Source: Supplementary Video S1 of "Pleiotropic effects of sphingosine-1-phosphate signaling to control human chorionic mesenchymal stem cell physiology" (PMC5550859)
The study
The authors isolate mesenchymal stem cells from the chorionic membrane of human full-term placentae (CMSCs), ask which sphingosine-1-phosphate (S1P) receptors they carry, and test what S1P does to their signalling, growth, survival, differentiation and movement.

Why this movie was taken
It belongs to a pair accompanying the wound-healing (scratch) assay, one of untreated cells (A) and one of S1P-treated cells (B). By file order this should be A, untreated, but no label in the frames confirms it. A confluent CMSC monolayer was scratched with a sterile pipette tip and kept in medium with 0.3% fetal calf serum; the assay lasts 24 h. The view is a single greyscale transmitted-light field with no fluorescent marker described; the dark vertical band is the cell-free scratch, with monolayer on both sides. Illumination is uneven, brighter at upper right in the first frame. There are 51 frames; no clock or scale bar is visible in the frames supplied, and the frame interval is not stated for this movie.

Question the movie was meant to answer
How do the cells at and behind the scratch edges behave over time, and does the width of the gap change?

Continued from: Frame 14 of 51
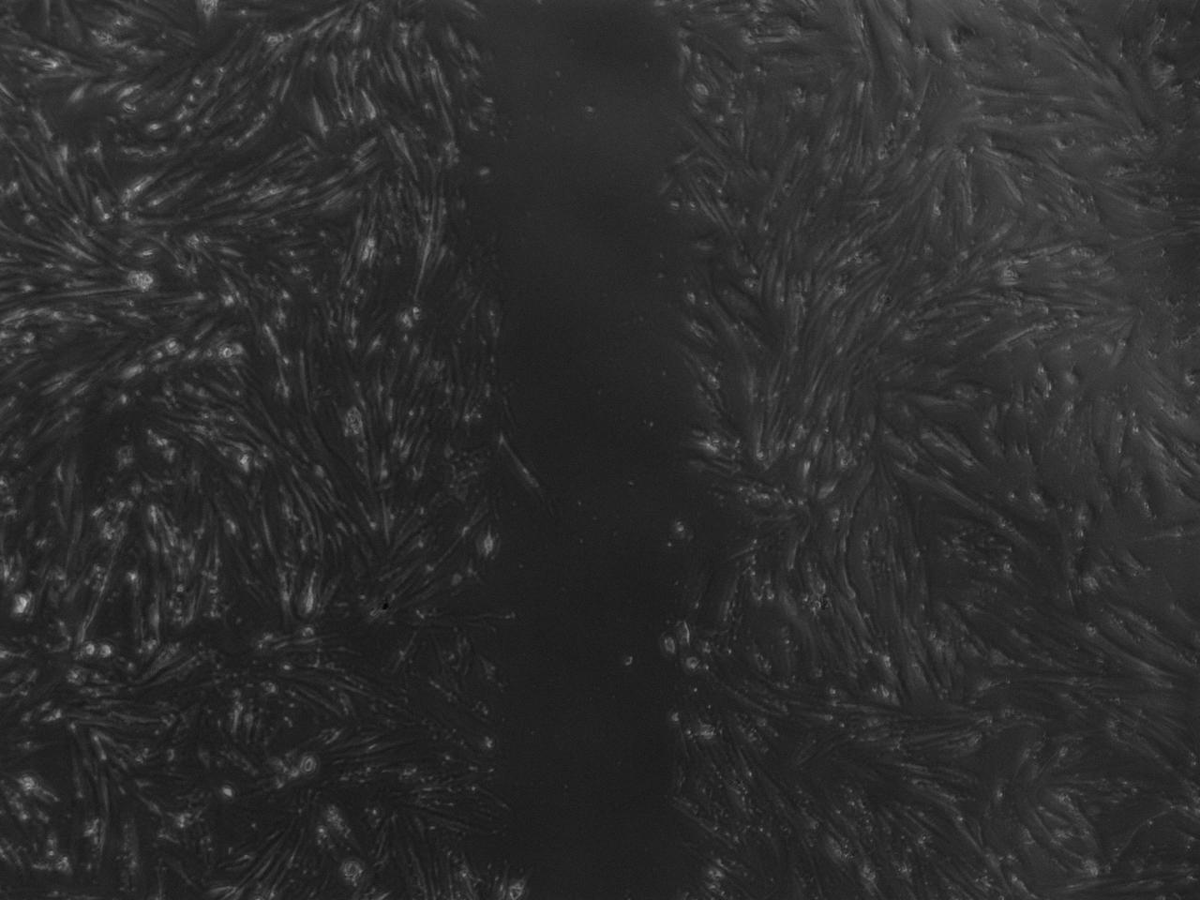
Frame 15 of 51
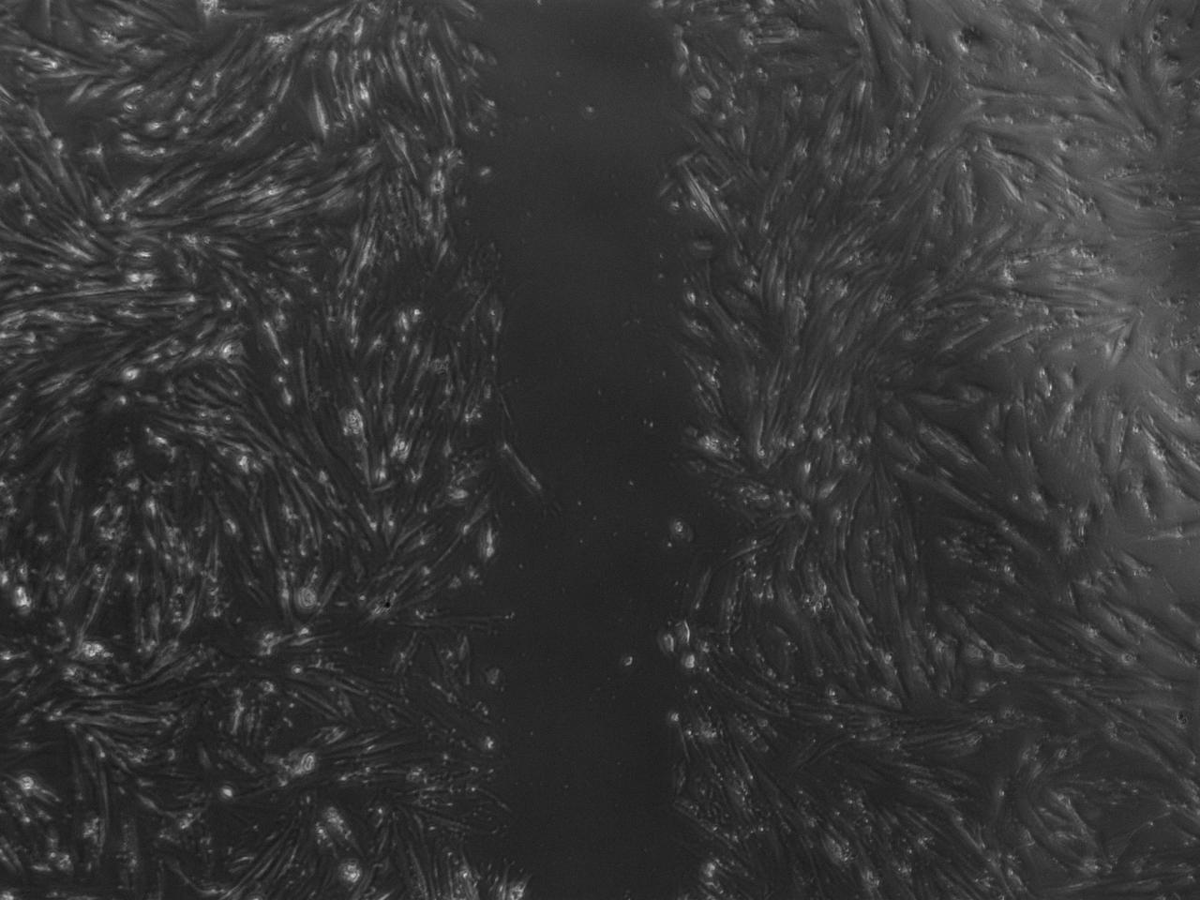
The pioneer CMSC is now carrying its body forward. Both its bright rear end and its nucleus-bearing front have shifted a little farther into the gap, while a fine thread still runs back to the old margin. The rear has therefore begun to give way while some old attachment persists, the step of mesenchymal migration that follows extension; myosin contraction probably supplies the pull.

Behind the edge, cells are still remodelling one by one. Deep in the pioneer's sheet, the two side-by-side round cells have given way to a single irregular bright body. Daughters flattening back onto the substrate could produce this, but they cannot be followed individually, so division remains only probable. Across the gap, the compact refractile cell in the aligned bundle has also turned irregular and less rounded. Such rapid reversal favours transient cortical contraction or a quick mitosis over lasting loss of adhesion, although cell breakdown is not excluded. Meanwhile an elongated cell low in the pioneer's sheet now looks rounder.

The round cluster on the opposite margin remains unspread, from weak attachment, injury or division. The gap holds its width and the bundles keep their alignment; the stronger relief on that side is lighting.

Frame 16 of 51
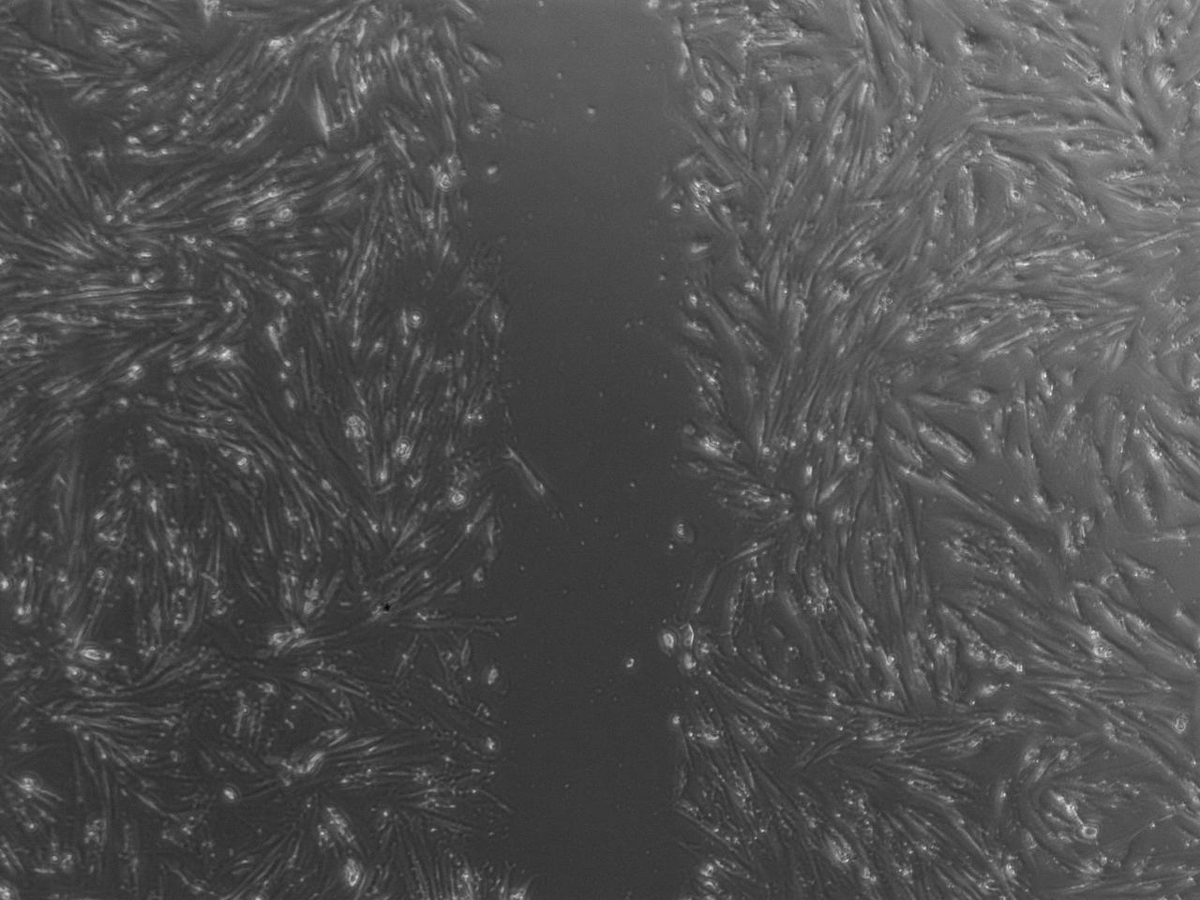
The pioneer CMSC keeps creeping into the gap: its thick body lies slightly farther out again and its rear has drawn away from the old margin, leaving a thinner, broken trailing thread. Front adhesions are probably holding while myosin pulls the rear along, so this is slow translocation by one cell, not a contraction in place.

The sheet behind is still remodelling cell by cell, with no coordinated advance. In the sheet opposite the pioneer, a small ring-like round cell now stands out in a bundle where none was distinct before, and a tapered spindle lower down has gained a compact, refractile body at one end. Both suggest local cortical contraction and loosened adhesion, perhaps before mitosis; daughters or fragments would be needed to decide. The surrounding bundles hold their alignment, so neighbours absorb these changes without flowing toward the wound. The general brightening is illumination, which makes cell outlines easier to see.

The round cluster on the opposite margin remains unspread, and the gap keeps its width.

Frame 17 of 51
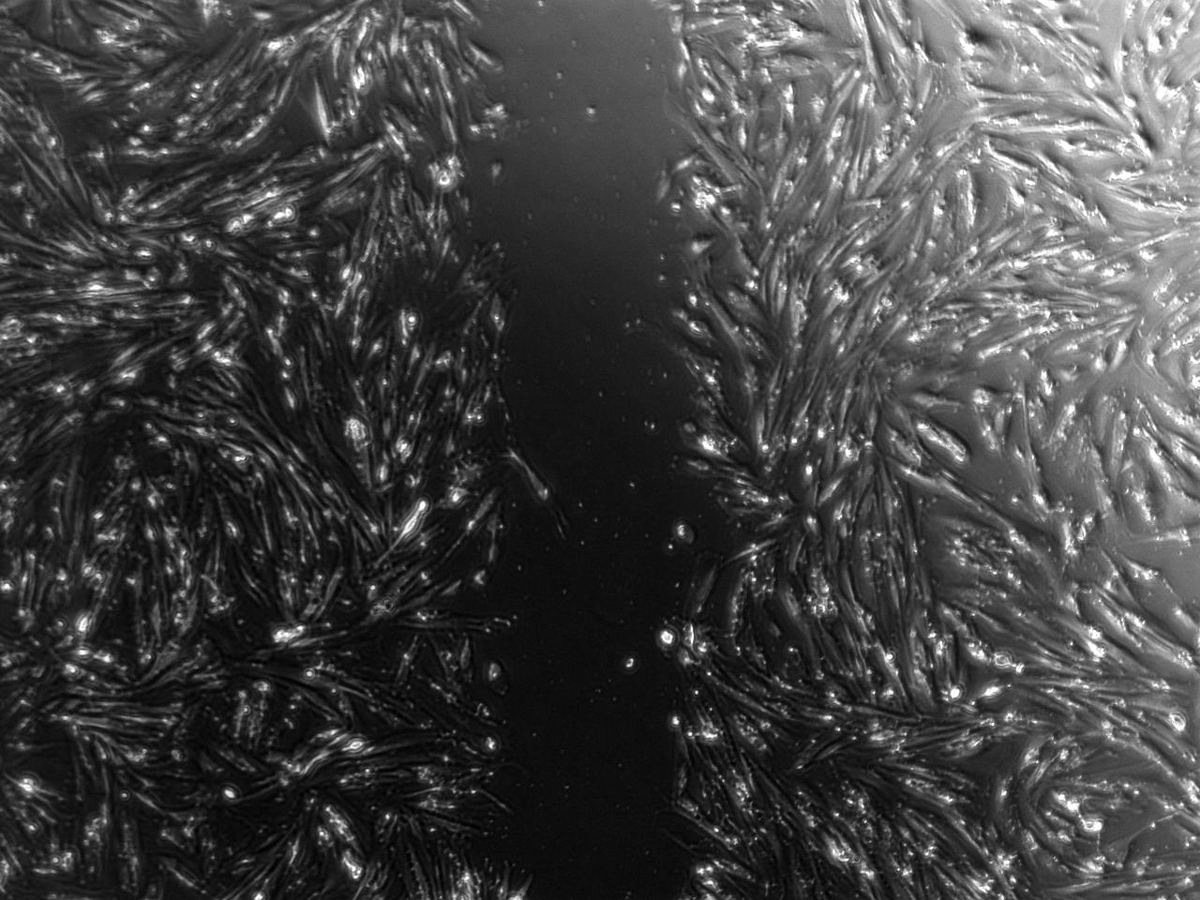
The pioneer CMSC advances again, its body a little deeper in the gap and its forked leading tip clearly farther out, while a fine rear thread still reaches back to the old margin. Since frame 13 its body has moved by roughly a tenth of the gap's width. Extension at the front and a slowly yielding rear are therefore working together, although the remaining thread shows that detachment is incomplete. Sharper contrast makes the tip easier to see and may exaggerate its gain.

The sheet is still turning over cell shape locally. Opposite the pioneer, the ring-like round cell from the last frame is no longer distinct, and an irregular, more elongated body lies in its place. It has probably relaxed its cortex and begun to re-spread. A rounded state this brief could be a quick mitosis or a transient contraction, and no daughters are resolved. The tapered spindle below it keeps its compact end. In the pioneer's sheet, a thick, refractile rod now stands out within a bundle a little behind the edge, suggesting a spindle cell that is contracting and lifting partly off the substrate.

Elsewhere the margins largely hold, and bundle alignment is unchanged.

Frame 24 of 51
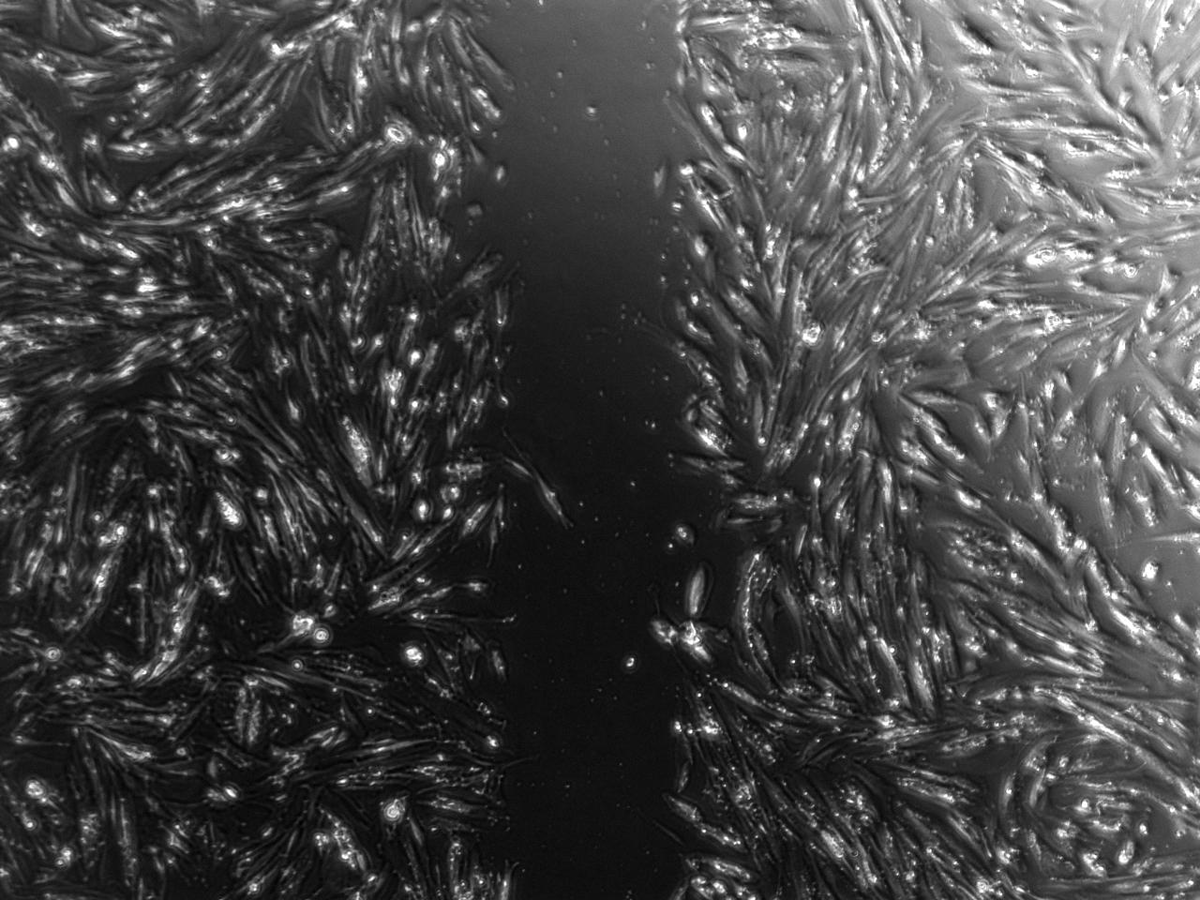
The pioneer CMSC reaches its farthest point and then stalls. Its body creeps on until about frame 21, then slips back slightly, although its tip stays well out in the gap. A long trailing process and a fine thread still tie it to the old margin, so front traction probably no longer outpulls the tethered rear. The rest of the wound edge makes almost no net advance.

Behind it, the thick refractile rod became lobed and separated into two: one part flattened into the bundle, while the other rounded up next to it and has stayed round. Division is a plausible reading, though one daughter staying round is unusual and two overlapping cells parting would look similar. Lower in that sheet, a short spindle also rounded and persists. Lasting rounding fits prolonged mitosis, weakened adhesion or injury.

Across the gap, the round cluster on the lower margin loses its smooth outlines: one cell flattens into a spindle and another becomes lobed and sends out fine processes. At least some of these cells were viable and can re-spread. A smooth oval body beside them along the wound edge thickens in place. A small round body nearby in the gap stays put. The bundles show no streaming toward the wound.

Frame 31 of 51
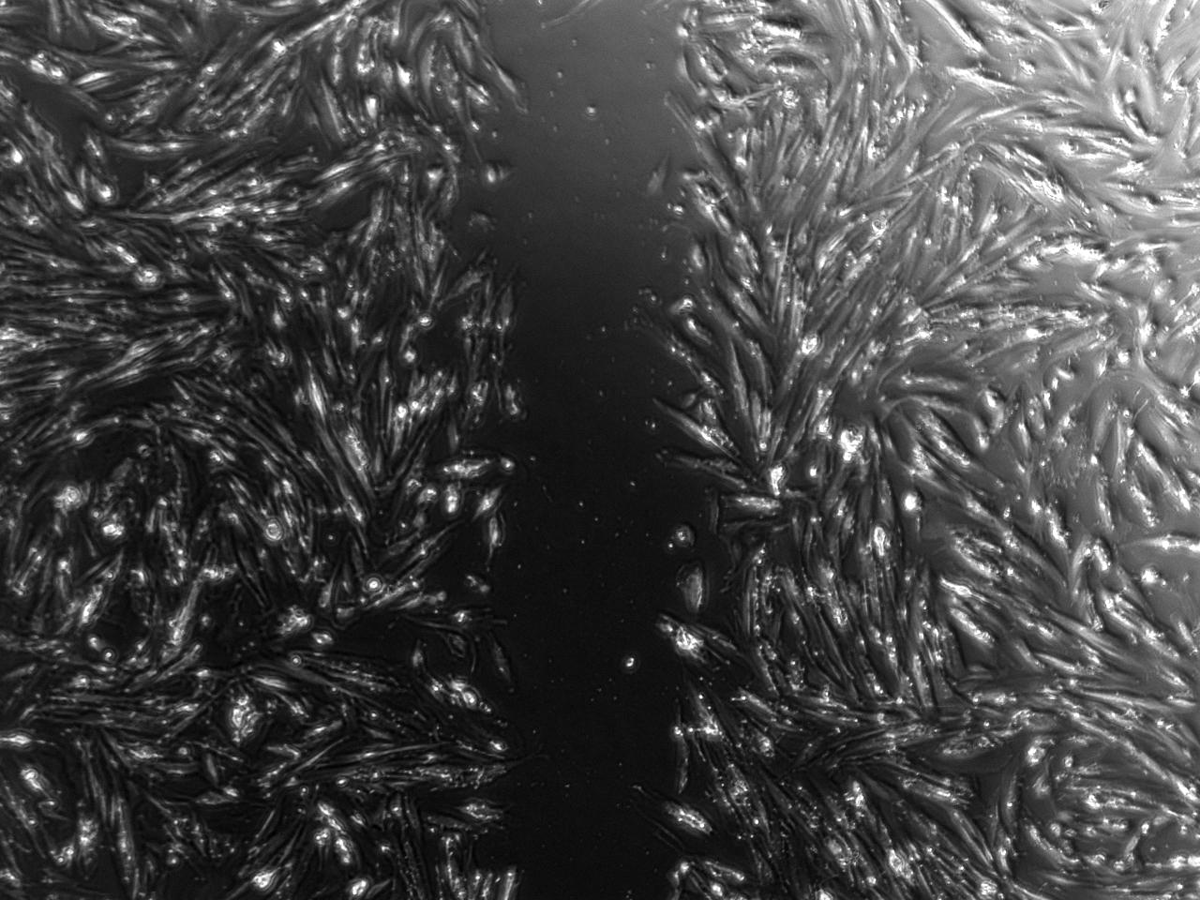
The pioneer CMSC has lost its excursion. After carrying its body into the gap by roughly a sixth of the gap's width and slipping back slightly, it was still stretched at frame 25. Within one interval it drew into a compact bright sphere lying on its old track, with a thread running back toward the margin. One interval later that sphere was gone and a similar one sat at the edge in line with the thread, while faint specks marked the abandoned track. The front adhesions probably failed and the cell recoiled along its tethered rear, leaving membrane remnants behind. Mitotic rounding or injury could start the same collapse; the body at the edge later turns irregular, but no daughters can be followed.

Across the gap, several spindle cells now fan their tips into the space, and the formerly lobed cluster has become an angled, elongated body. This supports re-spreading and suggests polarity is emerging at more sites. The gap is slightly narrower, mainly where such tips project. The small round body in the gap stays put.

Deep in the pioneer's sheet, cells still round and flatten individually, while the main bundles persist without streaming toward the wound.

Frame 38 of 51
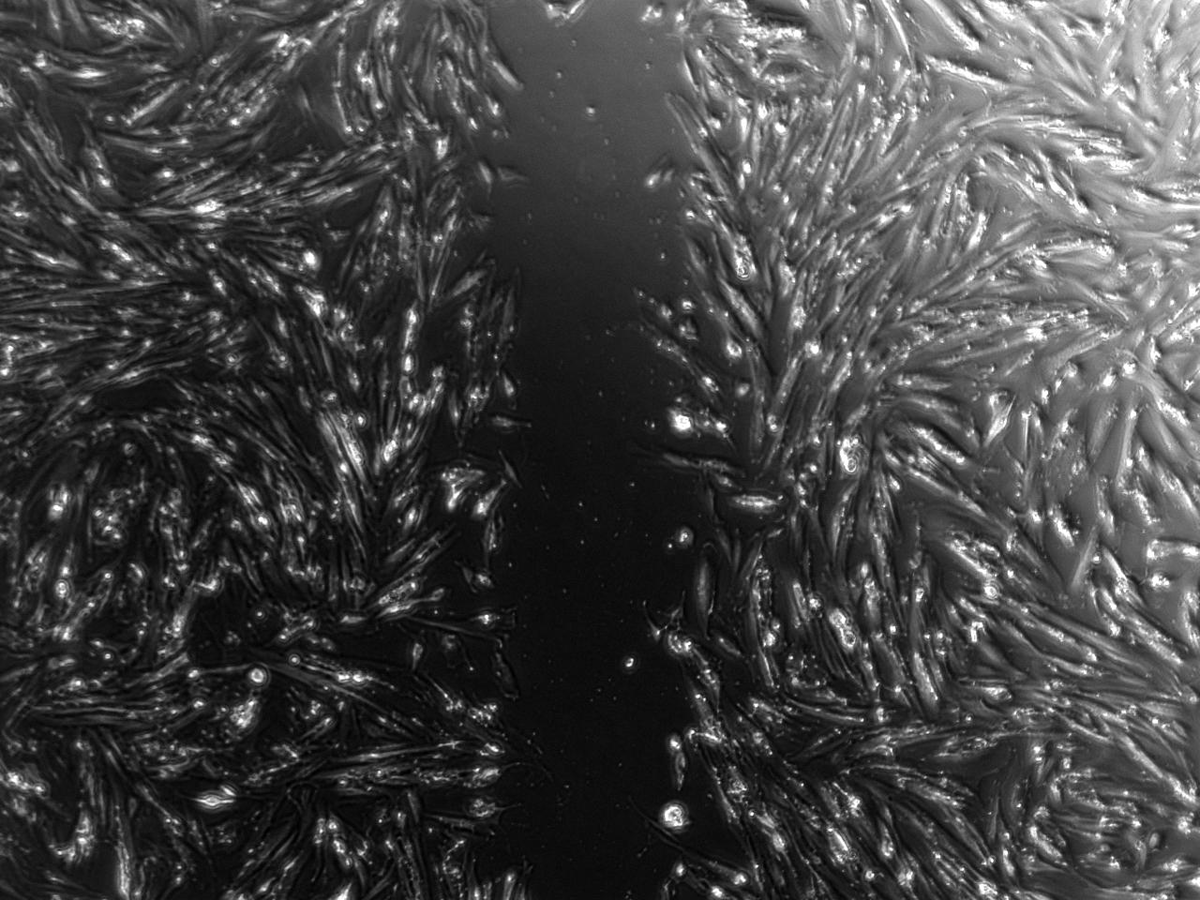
The wound margin opposite the failed pioneer is now the active one, and its CMSCs both reach out and round up. Low on that margin, a spindle stretches obliquely into the gap, then within about one interval shortens into a round, refractile cell that stays round, with a fine process still pointing into the space. Persistent rounding with a retained fibre resembles the cell that divided at the bare patch, so mitotic entry is likely; failed front adhesion is the alternative.

Just behind the fanned spindles, a long straight spindle gives a clearer sequence: it rounds within one interval, becomes irregular, then resolves into two bodies that move apart. This is probably another division. Nearer the edge, a second cell becomes irregular, then rounds, while a slender neighbour pushes a thin process slightly farther into the gap. The oval body flattens into a dimmer spindle, and the former cluster now bears fine processes, so these cells probably re-adhered.

Behind this edge, bright bodies appear and flatten within the aligned bundles. One patch acquires scattered granules and nearby cells look bubbly, so some may be blebbing or dying, though vesicle shedding could look similar. The gap has narrowed modestly, by slightly under a tenth since frame 31, without streaming of the bundles.

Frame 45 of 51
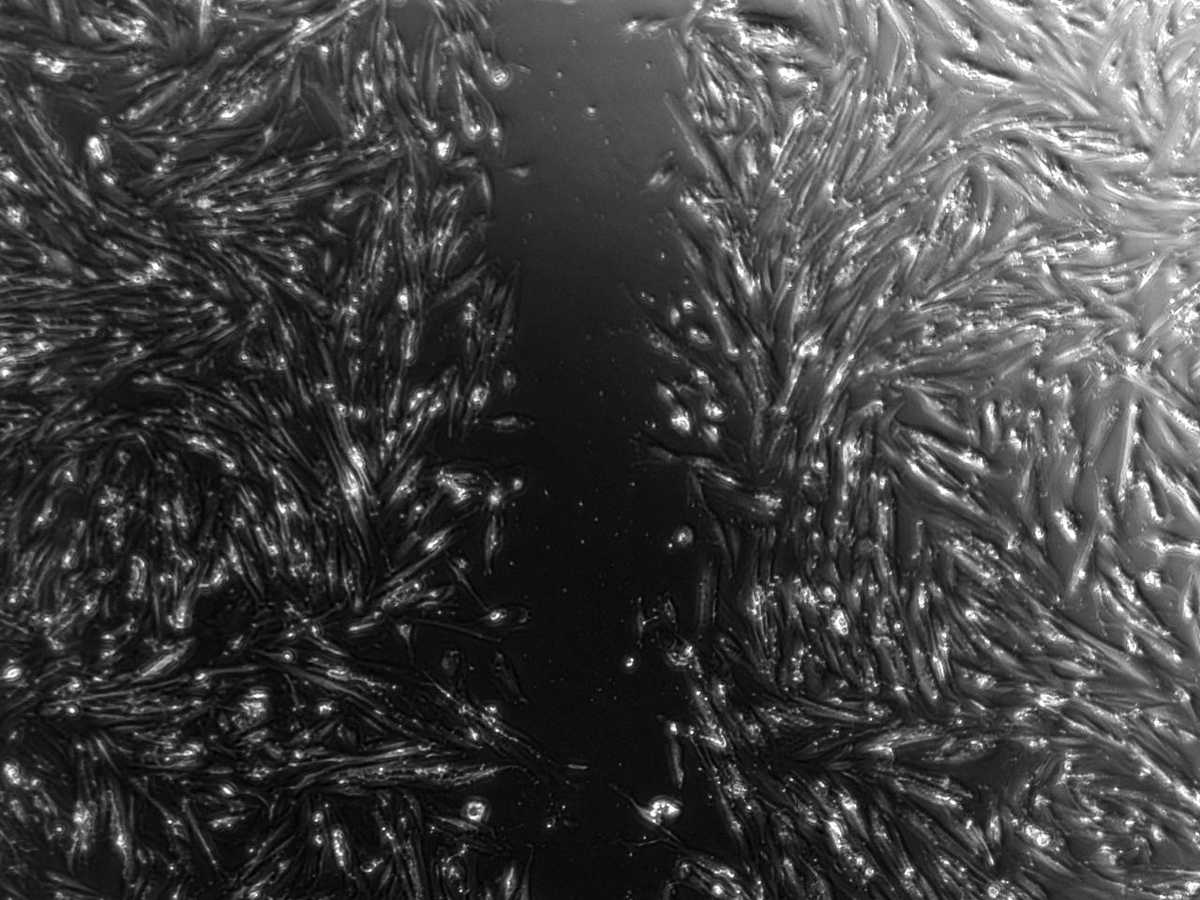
The CMSCs now make their deepest reach into the wound, mostly with long, thin processes. Low on the failed pioneer's margin, fine processes grow over successive frames until one bright tip lies well within the gap. Nearly opposite, the round cell noted at frame 38 becomes two-lobed, then separates into a rounded part and a wedge-shaped part that sends a process toward that tip. It has probably divided, with one daughter re-spreading into the gap through renewed actin growth while the other is still round; an earlier constriction in the spindle leaves two overlapping cells as an alternative. The facing tips now leave only a short distance between them, but no contact is visible.

Higher on that margin, the single bright round cell is replaced by a pair, then by about four separate bodies. One or two divisions are plausible, though neighbours rounding up would look similar. At the far end of the same margin, a spindle has entered the gap with its whole body. The lens-shaped cell low on that margin flattens, probably by re-adhering.

Deeper cells still round briefly within stable bundles. The gap is slightly narrower again, locally and without a collective push from behind.

